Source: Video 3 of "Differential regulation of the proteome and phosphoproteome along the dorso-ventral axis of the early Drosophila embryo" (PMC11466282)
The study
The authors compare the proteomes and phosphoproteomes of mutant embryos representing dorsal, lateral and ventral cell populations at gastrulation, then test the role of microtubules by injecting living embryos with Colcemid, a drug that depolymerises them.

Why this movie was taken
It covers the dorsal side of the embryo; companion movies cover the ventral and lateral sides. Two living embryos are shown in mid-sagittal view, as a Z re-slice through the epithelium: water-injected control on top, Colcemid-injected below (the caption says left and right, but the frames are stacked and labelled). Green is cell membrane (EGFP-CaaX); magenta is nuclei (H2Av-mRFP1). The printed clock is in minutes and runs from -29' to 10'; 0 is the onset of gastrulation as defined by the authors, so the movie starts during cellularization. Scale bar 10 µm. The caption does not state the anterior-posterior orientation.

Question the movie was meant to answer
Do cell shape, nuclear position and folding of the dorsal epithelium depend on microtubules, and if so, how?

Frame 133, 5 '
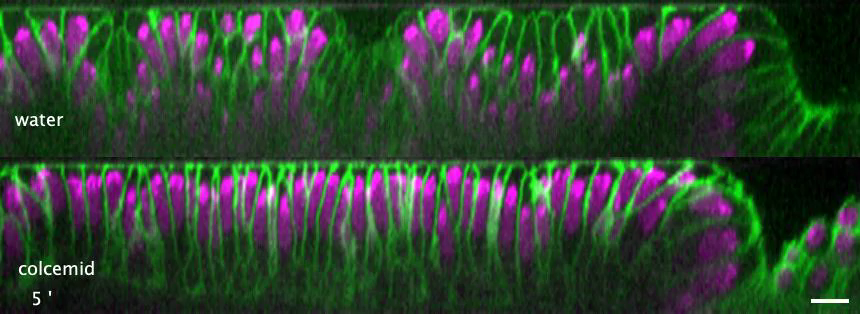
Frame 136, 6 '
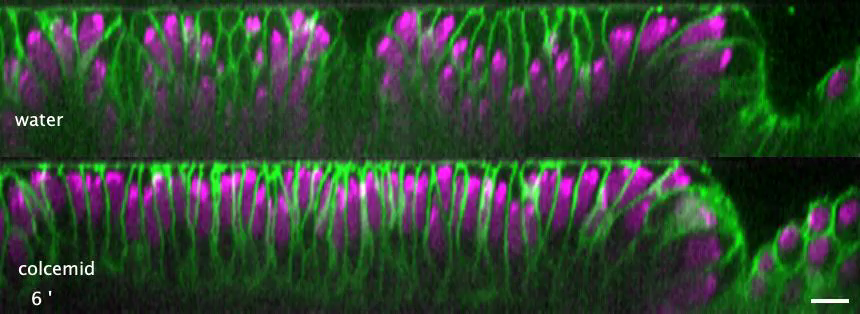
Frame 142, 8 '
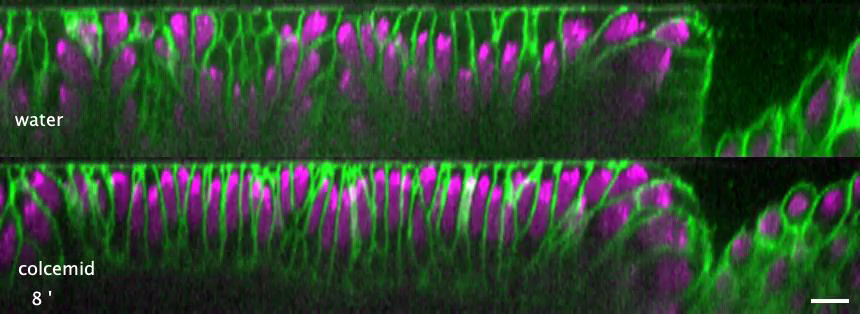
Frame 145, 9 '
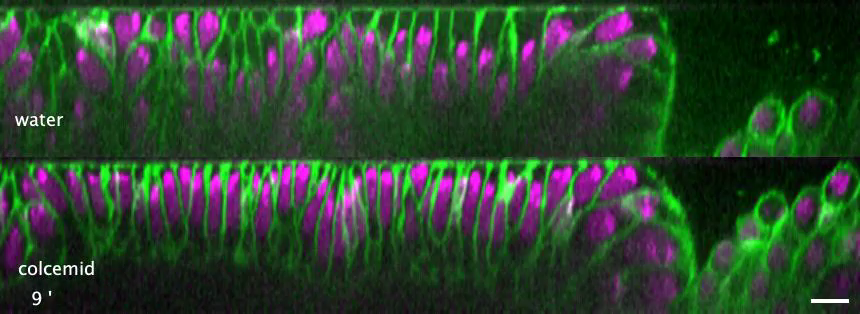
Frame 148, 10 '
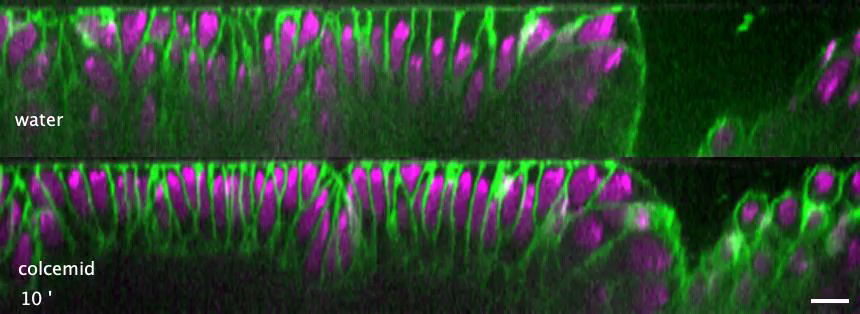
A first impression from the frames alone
The late Colcemid notch forms at about the same distance from the posterior lip as the control fold. Seen: the control fold closes at 8' roughly 100 µm anterior to the posterior shoulder; the Colcemid notch at 10' lies about 90-95 µm from its shoulder. It involves several neighbouring cells whose nuclei plunge together within about a minute, with converging apices. Note 13 favoured passive buckling. Inference: a matching position raises the chance that a patterned fold site survives and fires late or weakly through actomyosin, junction repositioning or residual microtubules. The shoulder itself moves and shortens and there is one embryo per condition, so this could be coincidence.

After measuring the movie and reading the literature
Drugged fly embryo dents where the fold belongs
In one fly embryo whose microtubules were dissolved, the back stayed flat through the normal folding period and then dented within about two minutes, at about the place where the one control embryo had folded; whether that place is a coincidence, a buckle or a leftover of the folding programme cannot be told from this movie.

What could not be tested comes first. The position claim needs several drug-treated embryos; there is one, with one notch. The cause needs myosin, junctions or a block of germ-band extension; none is here. The causal test I could run, whether the notch opens at the most crowded spot, did not support that idea.

What is seen is solid. In a normal embryo the dorsal epithelium makes two transverse folds. In the control the mid-field one starts with nuclei sinking well before 0' and is open from at least 4' to 8'. The Colcemid embryo stays flat there until 7'. Its nuclei then sink by about 5 um over three minutes, and at 10', the last image, a surface cleft about 3 um deep has opened. The cleft is in one image; its later course is unknown. Another site, near the left edge, shows a similar late nuclear drop but tracks poorly.

The position match holds and is better posed than the first reader put it. At the same clock time, 10', seam-to-shoulder is about 82 um in the control and 79 um in Colcemid. Traced back to -14', the notch cells lie inside the roughly 11 nuclei of the control fold domain, near its middle, and 18-20 nuclei separate them from the posterior bend, against 18 in the control. But a random notch would fall in that domain about 29% of the time, and near its centre about 8%.

The history of the cells does not settle the mechanism. Three of three control fold tracks lowered their nuclei by 59-73 px before -2'; the notch site lowered them by 3 px. This looks unlike the normal programme, but the drug blocks nuclear descent anyway, so a hidden programme might look the same. Late abrupt indentation does resemble published buckling after loss of the cephalic furrow (PMC12527943), where related ectopic folds also form near the normal site (PMC12527948). Against simple crowding, the notch was never the most crowded site, and its rank changed with settings and time.

I lean to buckling (45%), then a late patterned fold (20%), buckling at a surviving weak site (20%), another local cause (10%) and artefact (5%). Video 2 shows that a patterned fold can still form under the drug. The paper's Figure 7I stops at +5' and its text says the fold fails; the passages I retrieved do not mention the notch. The authors' other Colcemid dorsal embryos could decide it.

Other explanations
1. Residual patterned fold firing late, about 20%. For: notch within the control's 11-cell fold domain near its centre; the patterned cephalic furrow still forms under Colcemid, 5 min late; stable perinuclear microtubules are partly retained after the drug. Against: the site shows almost no early nuclear descent (3 px, one of the smallest of 29 sites), against 59-73 px in 3 of 3 control fold tracks between -14' and -2'. This is weak evidence, because the drug itself blocks nuclear descent and dome descent, so a patterned site might show no precursor. No late notch was detected where the anterior control fold would lie, although the left edge of the Colcemid view has deep nuclei and cannot be judged.
2. Hybrid: buckling at a pre-patterned weak site, about 20%. For: fits place and late onset; invaginations sometimes persist at the transverse fold sites after optogenetic Rho1 activation (PMC7717907). Against: not distinguishable here from chance plus buckling.
3. Another local cause (a drug-induced defect in these cells, or random irregular nuclei), about 10%. For: the drug makes Colcemid nuclei irregular; the deepest early nuclei are at tracks 140-160 and 480. Against: neither of those two groups had become a cleft by 10' (0 of 2).
4. Artefact (plane drift, neighbouring row in the re-slice), about 5%. For: one open-cleft image. Against: nuclear descent over successive images, converging membranes and surface gap agree.
Mitotic rounding is unlikely: notch nuclei are elongated.

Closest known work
PMC12527943 (opened), nearest: loss of the cephalic furrow gives later abrupt buckling at the head-trunk boundary; it suggests dorsal folds may also manage stress. Same: patterned fold absent, then late abrupt indentation. Differs: other site, genetic loss, buckling actually tested.
PMC12527948 (opened): cephalic furrow mutants form late, shallow ectopic folds near the canonical site at variable positions. So 'near the normal site' does not prove a surviving programme.
PMC7717907 (opened): invaginations sometimes persist where dorsal transverse folds form after optogenetic Rho1 activation. Same tissue, different trigger.
PMC4846315 (opened): dorsal cells are softer; no dorsal transverse fold result in the passages returned.
PMC3597240: not in the open collection. Wang 2012 and Takeda 2018 are known only as citations; whether they show late notches under Colcemid is unchecked.
Left as new: one late dent, under Colcemid, in the range of the missing dorsal fold.

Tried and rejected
Crowding as the selector of the notch site: in my first report I read nuclear spacing by eye from one time point (13 px over x=232-349 against 19 px over x=365-637 at 7') as support. The systematic test across five settings and six times does not hold it up, and I withdraw it as evidence. Pre-marking of the notch by earlier deep nuclei: not found. Absence of a precursor as strong evidence against a patterned fold: weakened, because the drug blocks nuclear descent anyway. A second Colcemid notch at x about 90 (10') or x about 57 (8'): scan hits, no cleft in the crop. Delayed tissue movement as cause of the delay: not supported, shoulders about 778 and 773 at 4', 643 and 652 at 10' at 40 px depth. The first shoulder detection was contaminated by posterior tissue and redone.

